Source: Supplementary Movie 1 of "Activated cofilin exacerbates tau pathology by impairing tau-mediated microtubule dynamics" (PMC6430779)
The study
The authors ask how the actin-severing protein cofilin relates to the microtubule-binding protein tau, using purified proteins, cell lines, mouse primary neurons, mice and C. elegans. One part tests axonal transport of mitochondria in neurons from wild-type mice, Tau-P301S mice (mutant human tau) and Tau-P301S mice with one copy of cofilin removed.

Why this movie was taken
It is the wild-type member of a set of three, one per genotype. Mouse primary neurons (cortical in the figure legend, hippocampal in the methods) were transduced with Mito-dsRed adenovirus, which labels mitochondria red, and grown in microfluidic devices. Axons in a microgroove were filmed live on day 14 in culture at 37 °C. Single red channel, one panel. The text gives a 10 min time lapse; the frame interval is not stated (36 frames in the file). No clock or scale bar is visible, and which end of the groove faces the cell bodies is not marked.

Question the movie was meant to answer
Do labelled mitochondria in these axons move, how many, and in which directions?

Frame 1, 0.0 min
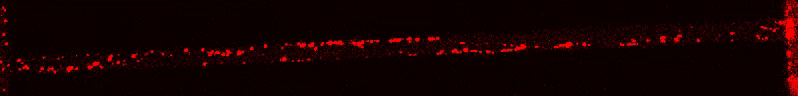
These wild-type mouse axons have threaded through a microgroove too narrow for cell bodies, and they carry a mitochondrial supply labelled by Mito-dsRed. Each punctum or short rod is a mitochondrion or a tight cluster, strung out in roughly two rows, so at least two axons, and probably a small bundle, share the groove. In axons generally, microtubules lie with their plus ends toward the tip; kinesin-1, coupled through Miro and TRAK adaptors, hauls mitochondria outward, and dynein brings them back. Many others stay docked, often by anchors such as syntaphilin, supplying ATP and buffering calcium locally. Tau binds the same microtubules and cofilin may alter that binding, so this movie sets the normal level of traffic against which the mutant-tau neurons will be judged.

At the start the axons are well stocked along the whole groove, but unevenly: mitochondria crowd into near-continuous runs in places and leave sparse stretches elsewhere. Most look short, which is typical of axons. The dense signal at one end of the groove is probably mitochondria-rich neurites or cell bodies in the adjoining chamber, but that alone does not identify the somatic side, so anterograde and retrograde cannot yet be assigned. A single frame also cannot separate moving mitochondria from docked ones.

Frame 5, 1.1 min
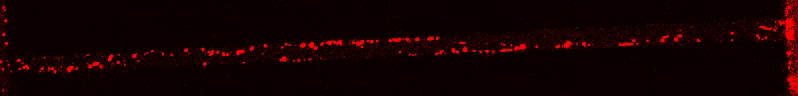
Most mitochondria in these axons stay docked over this first minute: the crowded runs along the middle of the groove and most of the sparser puncta keep nearly the same spacing. That fits anchoring to microtubules or actin, or motors that are disengaged, though a minute is too short to call any of them permanently stationary.

The few that move already go both ways. Near the densely labelled end, a mitochondrion creeps away from that chamber until it lies end to end with an elongated neighbour, and farther along an elongated mitochondrion slides the same way to meet a docked punctum by 1.1 min. In the half of the groove far from that chamber, a bright mitochondrion leaves its docked cluster by 0.6 min, heading toward the chamber, and by 1.1 min a short one emerges on the chamber side of the next cluster, probably the same organelle or a follower. Such short, slow shifts are probably interrupted motor transport. A bright punctum seen only at 0.9 min may be a fast mitochondrion passing through; its direction is unknown. With the somatic side unmarked, anterograde and retrograde remain unassignable.

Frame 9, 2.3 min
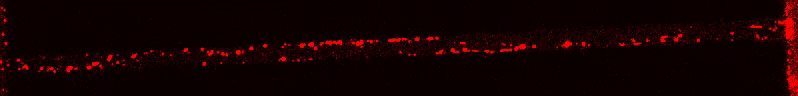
Motors now move a small minority of mitochondria in both directions, while the crowded runs in mid-groove and most scattered puncta stay docked. Near the dense chamber, the end-to-end pair gives way to one straight rod, shifted away from that chamber by 1.4 min, which then only creeps. A joined pair moving together would explain this, but so would a traveller sliding over its docked neighbour, and one channel cannot decide. The slowing probably means the motors are disengaging or working against an anchor. Farther into the groove, a small mitochondrion separates from a bright cluster and advances away from the dense chamber in uneven steps, reaching the edge of the next cluster by 2.3 min.

Other mitochondria go the opposite way. In the half of the groove far from the dense chamber, the short mitochondrion that had emerged from its cluster inches on toward that chamber and meets the next docked punctum by 1.7 min. The elongated one that had slid away from the chamber by 1.1 min shifts back by 2.3 min, as if opposing motors took turns. Traffic is therefore bidirectional, although which motor drives each direction is still unknown.

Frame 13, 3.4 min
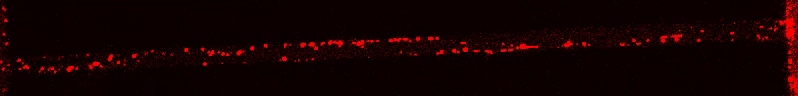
Motors carry one mitochondrion through the clearest stop-and-go run so far. Near the dense chamber, the long rod splits up: by 2.6 min its leading part has jumped away from the chamber, while a short piece stays at its chamber-side end. The traveller pauses until 2.9 min, jumps again by 3.1 min, then slows as it meets a docked cluster. The pause probably reflects brief motor disengagement, opposing motors or an obstacle. The piece left behind lies close to where the docked neighbour sat at the start, so two mitochondria that overlapped and parted is the simplest reading, though division is not excluded. A new small punctum also settles in the gap the traveller crossed, as a shed fragment or a separate arrival.

Farther into the groove, the small mitochondrion that had travelled away from the chamber is no longer distinct by 2.6 min, having apparently joined the next cluster. A rod then grows out of that cluster toward the chamber, short at 2.9 min, longer at 3.1 min and holding at 3.4 min, with no matching rod in the gap beforehand. It is probably a mitochondrion sliding out, or one elongating. Most others remain docked, and directions still cannot be assigned to kinesin or dynein.

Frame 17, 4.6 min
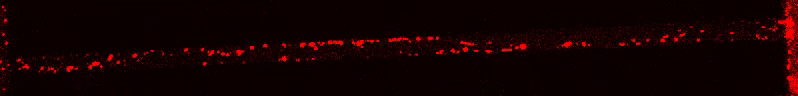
Motors appear to carry an elongated mitochondrion past a docked one and farther from the dense chamber. The rod that projected toward the chamber at 3.4 min has withdrawn by 3.7 min to the opposite side of the bright docked punctum, overlaps its neighbours with little progress until 4.3 min, and is gone by 4.6 min. A rod of similar form then appears farther along in the other row of mitochondria, lying over a short docked mitochondrion. It is probably the same organelle after a fast run, though the jump is too large to prove it. Because the rod had lengthened out of this cluster before withdrawing through it, a reversal is likely: it advanced toward the chamber, paused and turned. A fast arrival from the chamber side between frames is possible but was not seen.

Just beyond, two short mitochondria that had parted briefly at 3.4 min again read as one continuous rod by 4.0 min. Close end-to-end alignment explains this as well as fusion. Nearer the chamber, the earlier traveller leaves its docked cluster; brief lengthening at the next puncta by 3.7 min, then a broader cluster ahead at 4.0 min, may mark its passage. Most others stay docked.

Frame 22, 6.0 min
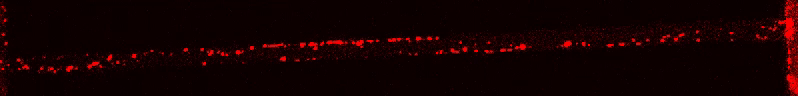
Motors carry one elongated mitochondrion on a long, processive run past the crowded docked population. The rod seen in the gap at 4.6 min overlaps the end of the mid-groove run by 4.9 min and seems to bridge a gap farther along by 5.1 min. It is hard to separate from its neighbours at 5.4 min, but a similar rod shows near the run's far edge at 5.7 min and is clear of it by 6.0 min. This steady progress away from the dense chamber favours a single traveller, though its identity through the crowd is inferred. Most docked mitochondria keep their places, so the crowd is probably anchored, not a traffic jam. The exception is the short bright mitochondrion the rod covered at 4.6 min: docked since the start, it is gone by 4.9 min, leaving a dim punctum. It may have left with the rod or fused with it.

Nearer the chamber, the punctum that settled at 3.1 min steps away from the chamber by 6.0 min. Small mitochondria also appear for single frames in normally empty stretches between 5.4 and 6.0 min, in an order that suggests fast transport toward the chamber, though they cannot be linked with certainty. The rod formed by 4.0 min reads as separate puncta by 5.1 min, favouring alignment over lasting fusion.

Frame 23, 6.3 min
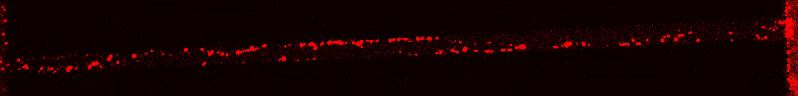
Motors keep the long mitochondrion moving away from the dense chamber. In one frame interval, the rod that had just cleared the crowded run advances by about one and a half times its own length and crosses the gap ahead. It now lies alongside a bright docked punctum, with its leading end reaching the next small cluster. Its length changes little, so this is translocation of the whole organelle, not stretching or growth, and probably reflects sustained pulling by one set of motors.

The docked punctum keeps its place as the rod slides by slightly to one side, so the traveller is probably on another microtubule in the same axon, or in a neighbouring axon. Two small puncta, one that the rod's leading end overlapped and one just behind it, also stay put. They look like docked mitochondria, not fragments shed in transit.

Other mitochondria move in the same interval. A small one now protrudes from the chamber side of a docked punctum in the mid-groove run, and the punctum that had begun stepping away from the chamber moves on a little farther. Small mitochondria also appear at new places between the run and the chamber, but their direction cannot be read from one step. Most others hold their spacing. Without a marked somatic side, no run can be called anterograde or retrograde.

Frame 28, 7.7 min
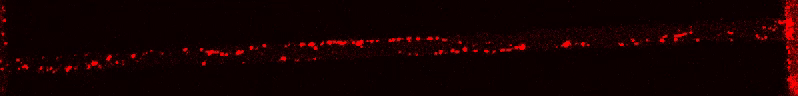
Motors carry the long mitochondrion through another run, then seem to lose drive. By 6.6 min it has left the bright docked punctum and spans the gap beyond the next cluster; by 6.9 min it overlies two short docked mitochondria. It reaches the following cluster by 7.1 min, then only creeps, leaving a slim gap behind its trailing end by 7.7 min. This is probably partial motor disengagement, opposing motors or local anchoring. The mitochondria it passed keep their positions, and no new piece persists along its path, which supports whole-organelle transport without shedding.

Another mitochondrion makes a clear run the opposite way. The small one seen inside the mid-groove run at 6.3 min overlaps the next docked punctum by 6.6 min, emerges from the run's chamber-side end at 7.4 min and stands beyond it as a separate punctum at 7.7 min, while the run's last docked mitochondria stay in place. This is a discrete organelle passing docked ones, not elongation of the run. Nearer the dense chamber, a short mitochondrion hops toward that chamber onto a bright cluster by 6.9-7.1 min, and a rod there lengthens toward a neighbouring punctum. Traffic is thus bidirectional, though most mitochondria remain docked.

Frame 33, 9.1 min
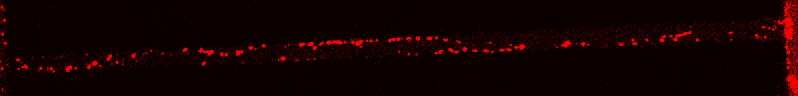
Motors appear to move a small mitochondrion away from the dense chamber, now on the chamber-side stretch of the groove. It becomes distinct by 8.0 min, past a docked punctum, advances by 8.3 min, and takes a shorter step by 8.6 min to the near end of an elongated, docked mitochondrion, itself now continuous with the punctum beside it. By 8.9 min the traveller can no longer be told apart. The shrinking steps suggest motors disengaging or meeting resistance at the occupied site. Overlap or close alongside docking is as likely as fusion, and an unresolved onward run is possible. Its origin before 8.0 min is uncertain.

The long traveller creeps on before it stops. Its leading end meets the next docked punctum by 8.0-8.3 min, its trailing end draws up by 8.6 min, and it then holds still to 9.1 min, so motors were still pulling weakly or intermittently before the organelle was halted. The small mitochondrion that had left the mid-groove run toward the dense chamber stays where it stopped at 7.7 min, as a newly docked punctum. Motors can thus both empty and fill docking sites within minutes. Nearly all other mitochondria hold their spacing, consistent with stable anchoring alongside occasional transport.

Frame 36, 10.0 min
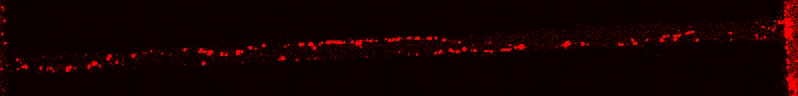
No clear motor-driven run occurs in this last minute, so the axons close the recording with nearly all their mitochondria docked. The crowded mid-groove run and the clusters on either side hold their spacing. The long traveller stays where it halted by 8.6 min, a stop of at least 1.4 min, and the small mitochondrion that left the mid-groove run also keeps its new place.

Local changes are small. Near the dense chamber, an elongated profile looks more like separate short mitochondria by 9.7 min, with its chamber-side end shifted very slightly toward the chamber. Closely aligned mitochondria slipping apart would explain this, as would fission, and one channel cannot decide. Farther into the groove, neighbouring puncta read as a short rod from 9.4 min, again through alignment or fusion.

Over the whole movie, these wild-type axons show a few stop-and-go runs amid a stable majority. The longest go away from the dense chamber, but other mitochondria clearly travel toward it, so traffic is bidirectional, as reported for cortical axons in other microfluidic cultures (PMC6128875). Quiet minutes like this one show that traffic is intermittent. Without a marked somatic side, anterograde and retrograde remain unassigned.

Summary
Axons keep most mitochondria docked, where they supply ATP and buffer calcium locally, while motors carry a few along microtubules. In these wild-type axons, crowded runs and sparser puncta held nearly the same spacing from 0.0 to 10.0 min, which suggests stable anchoring. Against this background, a few mitochondria moved in both directions, stopping and starting. Near the densely labelled chamber, one moved away in jumps at 1.4, 2.6 and 3.1 min with pauses between; another small one reached a neighbouring cluster by 2.3 min. The longest traveller, an elongated mitochondrion, probably passed the mid-groove crowd between 4.6 and 6.0 min, crossed a gap by 6.3 min, slowed by 7.1 min and crept to a halt by 8.6 min. Others went toward the dense chamber: one or two short ones between 0.6 and 1.7 min, and one that left the mid-groove run from 6.3 min and docked beyond its end by 7.7 min. Intermittent motor engagement, opposing motors or local anchors probably explain the pauses; the movie labels none of these.

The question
The movie answers this partly. Labelled mitochondria do move: the long traveller, clear of the crowd at 6.0 min and farther on by 6.3–7.1 min, is the best evidence. I count about four runs away from the dense chamber (0.6–4.0, 1.1–2.6, roughly 3.7–8.6 and 8.0–8.6 min) and at least two toward it (0.6–1.7 and 6.3–7.7 min), plus short hops and back-and-forth shifts: a small minority of the visible mitochondria. Single-frame appearances at 5.4–6.6 min suggest further fast travellers, perhaps toward the chamber, but frames about 17 s apart cannot link them. Overlap and bundled axons also make the count approximate. Traffic is bidirectional, but without a marked somatic side anterograde and retrograde cannot be assigned. A docked majority with no preferred direction is also reported for maturing mouse cortical axons in microfluidic culture (PMC6128875). This movie alone says nothing about mutant tau or cofilin.

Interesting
First, the long mitochondrion passes crowded, docked ones while nearly all stay put (4.6–6.3 min). Docking may leave tracks free, or the traveller may use a neighbouring axon. One short mitochondrion, docked from the start, vanished as the rod crossed it (4.6–4.9 min) and may have been carried off or fused. I am fairly confident of the passage and the loss, but not of a shared axon; sparse axon labelling with photoactivated mitochondria would test this.

Second, travellers often stop beside docked mitochondria (1.7, 3.4, 8.6 min), and one set up a lasting new site at 7.7 min. These could be sites of high calcium, presynaptic boutons or physical obstacles. Confidence in the cause is low, because crowding also hides movement. Imaging calcium and a synaptic marker together, then removing syntaphilin, would help separate these.

Third, mitochondria meet end to end and part repeatedly: two read as one rod for most of the first three minutes, separate at 3.4 min, one rod by 4.0 min and separate again by 5.1 min. This could be transient fusion and fission, but simple alignment is likelier. Confidence in the contacts is moderate, in fusion low. Photoactivatable matrix GFP would show whether contents mix, and Drp1 inhibition whether separation needs fission.

